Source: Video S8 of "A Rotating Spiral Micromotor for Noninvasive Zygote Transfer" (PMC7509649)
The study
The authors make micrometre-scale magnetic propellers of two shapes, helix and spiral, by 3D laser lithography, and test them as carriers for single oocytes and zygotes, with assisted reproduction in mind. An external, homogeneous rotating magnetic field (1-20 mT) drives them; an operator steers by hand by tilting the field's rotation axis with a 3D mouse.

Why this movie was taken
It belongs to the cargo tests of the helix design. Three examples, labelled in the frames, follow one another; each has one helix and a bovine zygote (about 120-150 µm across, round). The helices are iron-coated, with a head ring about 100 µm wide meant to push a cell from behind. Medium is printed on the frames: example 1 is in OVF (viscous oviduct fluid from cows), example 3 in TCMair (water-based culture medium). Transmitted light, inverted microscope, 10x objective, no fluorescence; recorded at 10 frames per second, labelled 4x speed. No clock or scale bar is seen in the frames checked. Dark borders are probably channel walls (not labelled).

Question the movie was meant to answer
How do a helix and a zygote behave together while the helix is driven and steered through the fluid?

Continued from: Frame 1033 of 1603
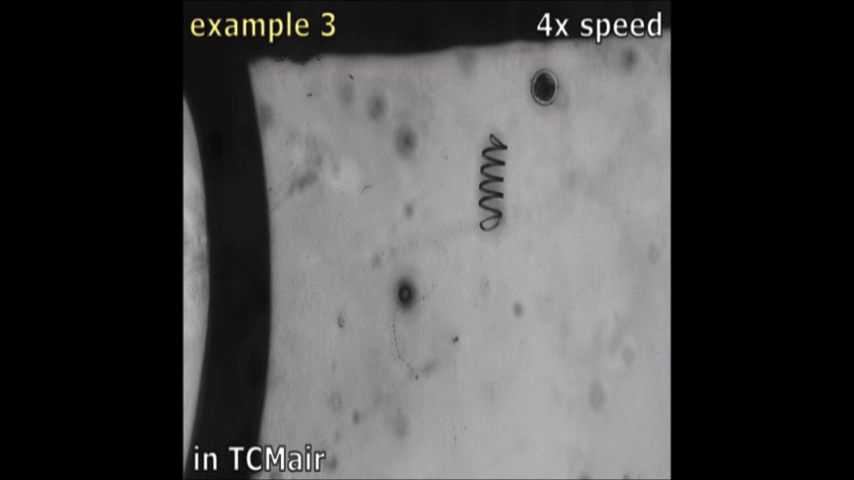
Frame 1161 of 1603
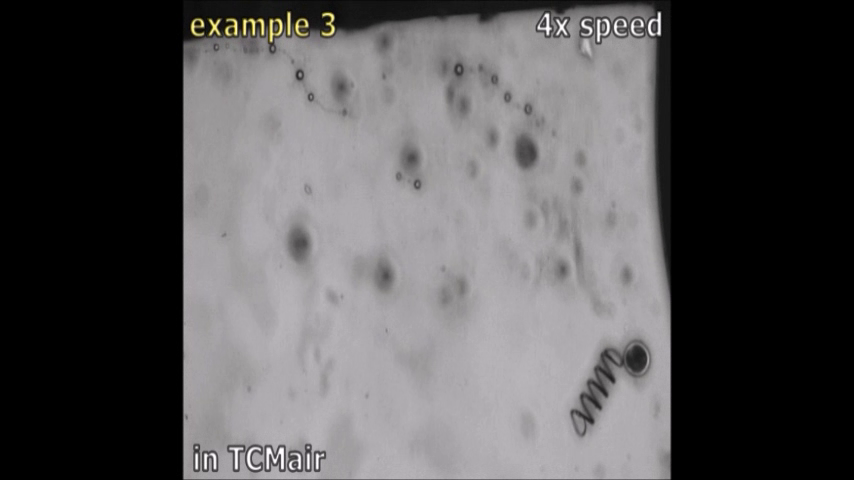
The helix first herds the zygote nearly six diameters away from the chamber wall, then catches it at its leading tip for the fastest sustained carriage so far. Its tip first meets the cell and pushes it closer to the wall. It then passes between cell and wall, leaving the cell pushed or swept toward mid-chamber but briefly free, and recaptures it from the wall side. Next it pivots by about half a turn with the zygote staying at its tip, so a large turn need not cause loss when the helix swings around the cell. Against fixed deposits, the pair then covers about 9-10 cell diameters per 21 frames along the wall, well over one and a half times the earlier straight runs if time is continuous, then slows as it nears the end wall, where braking is probably deliberate.

The helix's axis lies about 50-70° from its path, so sideways rolling probably now supplies most of the transport. The path again lies on the same side of the heading as in the second example. The cell ends off-axis, on the side toward which the pair travels, as expected if it is being swept sideways.

Refocusing sharpens cell and helix as many deposits blur, supporting different depths. The zona looks intact.

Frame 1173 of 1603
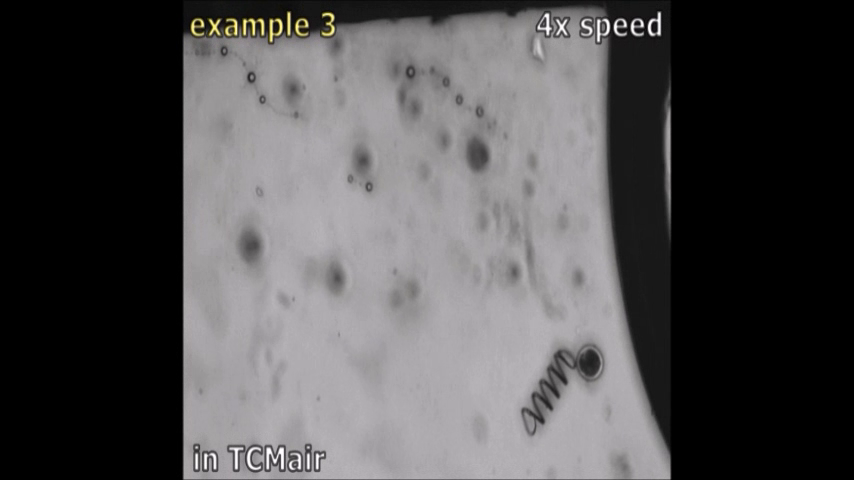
The helix has stopped with the zygote still at its head, so the braking near the end wall has become a standstill. Against fixed deposits, neither helix nor cell moves by more than about a tenth of a cell diameter. At the pace of the preceding fast run, they would have covered five to seven. The shift in view is stage movement, which now exposes more of the wall, about one and a half diameters beyond the cell's centre.

The coils keep nearly the same appearance and heading, so the field has probably stopped turning or is too slow to give net drive. A deliberate halt seems likelier than a jam, because the wall is not touching the pair.

The zygote stays beside the tip without drifting, as expected for a settled cell in still fluid; this does not show adhesion. Its cytoplasm outline also holds steady, which supports reading its changes during transport as rolling. The zona looks round and undented.

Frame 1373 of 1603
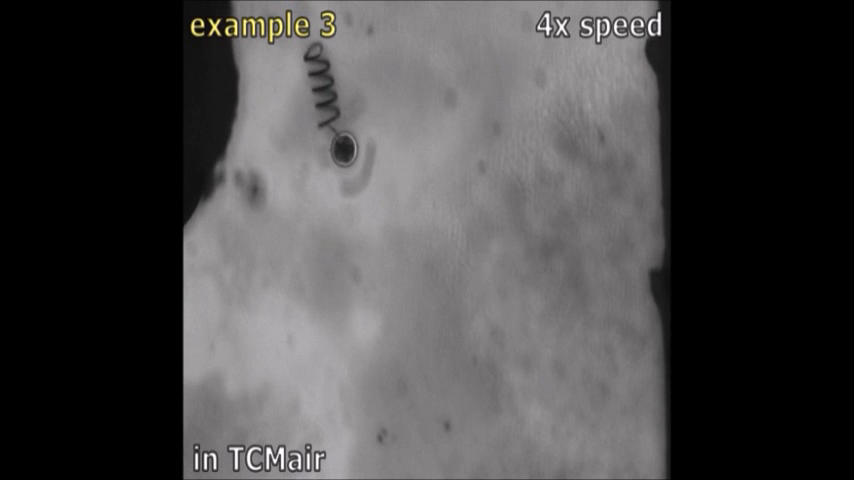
The helix leaves its standstill by the end wall and carries the zygote away, so the halt was not a jam. It drops back slightly, leaving the cell just off its tip for a moment, then swings around and takes the cell at its tip from the other side. Against fixed deposits, the cell then moves about ten diameters back from that wall while the helix's heading nearly reverses. The heading swings sharply again toward the next, straighter channel, with the zygote still at the head. Large turns therefore do not always cost the cell, provided that the helix pivots around it.

From the channel entrance onward the pair looks most stable. It covers about ten cell diameters per 33 frames, somewhat faster than the second example's straight runs, and the helix's heading is steadier than in that example. The axis points roughly 30° away from the near wall, yet the cell stays about 4.5 diameters from it, again fitting sideways rolling offset by steering.

By the end, where the channel widens, the heading is closer to the channel direction. A thin line again joins the last coil to the cell's edge, probably the head's support or ring seen edge-on. The zona still looks round.

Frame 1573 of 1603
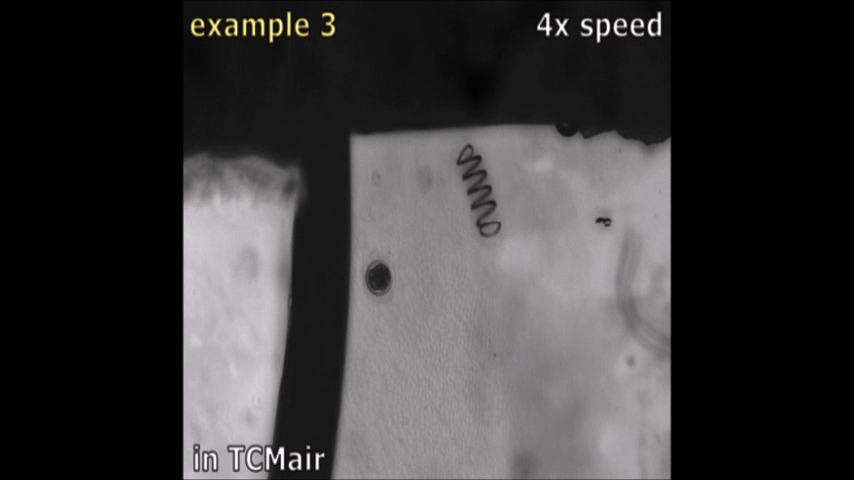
The helix completes delivery: it carries the zygote to the corner by the dark partition, then leaves it free. The cell first travels about 11 diameters with the helix, is left beside it as the heading turns, and stays there while the helix pauses. The helix then swings around to recapture it at the tip, with a net move of four to five diameters. It next covers about nine to ten diameters in 33 frames without visible loss, its axis again 25-40° off the path, before stopping near the partition.

There the pair stands still with the cell at the tip. The helix then backs straight off along its axis by about one diameter with hardly any change of heading, and the zygote follows by only about 0.4 diameter, probably drawn by the fluid, before it stays behind. The helix turns only after that. This order fits a deliberate release by reversing rotation, though the field itself is not seen; the clean separation again argues against a tether. A nearby dark fragment lies still while the helix is still and starts to move and turn when it does, so it is probably magnetic debris responding to the same field.

The zona looks round and intact, though this cannot establish viability.

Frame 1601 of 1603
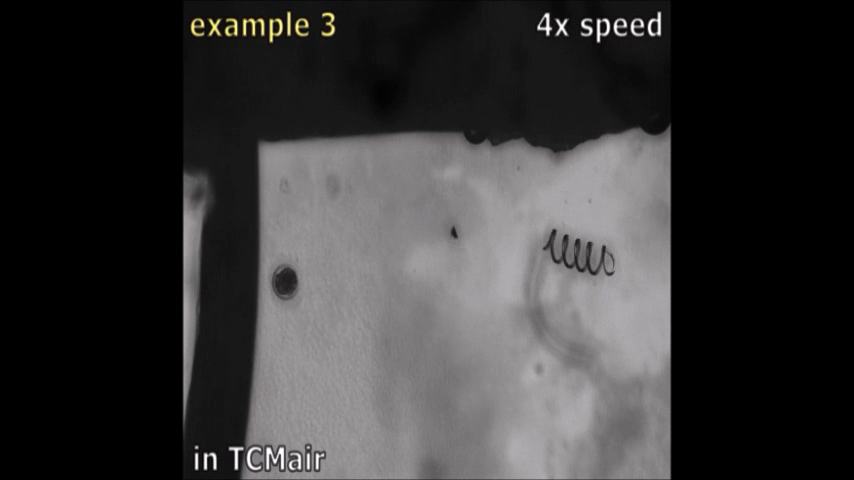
The helix withdraws and the zygote stays where it was delivered, so release in this example is complete. Relative to the partition and corner, the helix moves about seven more cell diameters away, widening their separation from between four and five to roughly ten. The zygote shifts by no more than about a fifth of a diameter, probably moved by flow as the helix leaves. It otherwise behaves as a settled, untethered cell, and its nearly constant cytoplasm pattern again suggests that rolling needs a nearby motor.

The helix turns about 60° and then moves mostly along its axis, so corkscrew thrust probably dominates here rather than rolling. More than one dark fragment moves independently, alternating between elongated and compact as if tumbling. One travels roughly crosswise to the helix's path, so debris does not simply follow the helix. It still fits magnetic debris rolling in the same rotating field, and not bulk flow, which would carry the zygote too.

The zona remains round and intact.

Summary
A zygote cannot swim, so a magnetically rotated helix supplies the motion. Corkscrew thrust and probably rolling near the floor drive the helix, while contact and viscous flow move the cell; the authors also describe a vortex inside the helix that helps to hold the cargo at times. Times are frame numbers because possible cuts make real durations uncertain.

In oviduct fluid (frames 1-97), the helix carried the zygote along a curve, then separated from it. In the second example, in TCMair (105 to about 1030), carriage alternated with loss and recapture. Long carriage filled 193-513, losses clustered at bends (frames 521-913), and a second sustained run followed (921-1025). Between 689 and 817 the operator recaptured a resting zygote.

In the third example (from 1033), the helix found a free zygote, caught it by 1161, paused by the end wall near 1173, and carried it to a corner. It halted there, backed straight off by 1573 and withdrew to about ten cell diameters by 1601, leaving the cell behind. The zona stayed round and intact wherever it could be seen.

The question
The helix and zygote behave as a loose, steerable pair. The cell usually stays at the leading end on straight runs and gentle turns (193-513, 921-1025), although in the second example the helix's heading jumps by 15-20° between closely spaced views, through quick realignment by hand or wobble. The cell often slips beside the head or separates when the heading changes sharply (105-193, 521-681, 821-913). Sharp turns are not always fatal: in the third example the helix pivoted around the cell by about half a turn and kept it at its tip (1063-1075). The operator can recapture a lost cell (689-817), and the third example completes capture, transport and release (1033-1601).

The movie answers this clearly for TCMair but only partly for oviduct fluid, which has one short example. It cannot fairly compare the media, since geometry, steering and field settings may differ. Contact force, intent behind most separations, and zygote viability remain unknown.

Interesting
1. The cytoplasm's pattern changed from view to view during transport but held nearly steady at rest (685-706, 1161-1173, 1573-1601). The whole zygote probably rolls, although the cytoplasm could turn inside the zona. Confidence is moderate. Tracking zona-bound beads and the polar body together would separate these, and development after matched rolling would show whether it matters.

2. The zygote separated cleanly in both media, suggesting little adhesion between zona and helix. Confidence is fairly high for TCMair, low for oviduct fluid. Adhesion is not excluded in general: smaller titanium-oxide-coated helices stuck softly to lymphocytes (PMC6190376), and oviductin from oviduct fluid binds reversibly to the zona (PMC11095233), so it could alter stickiness. Pull-off forces could be compared after different exposure times to oviduct fluid.

3. During carriage in TCMair the path lay about 20-40° or more off the helix's axis, mostly to the same side of its heading whatever the channel direction. In other work helices turning near a wall drift sideways in this way (PMC7614617), and undriven zygotes barely moved, so both probably work near the floor. Confidence is moderate because depth was not measured, and a helix without cargo in a companion movie drifted to the other side. Rolling might behave differently on the oviduct's soft, folded, ciliated lining. Side-view tracking at different heights, then on explanted oviduct, would test this.

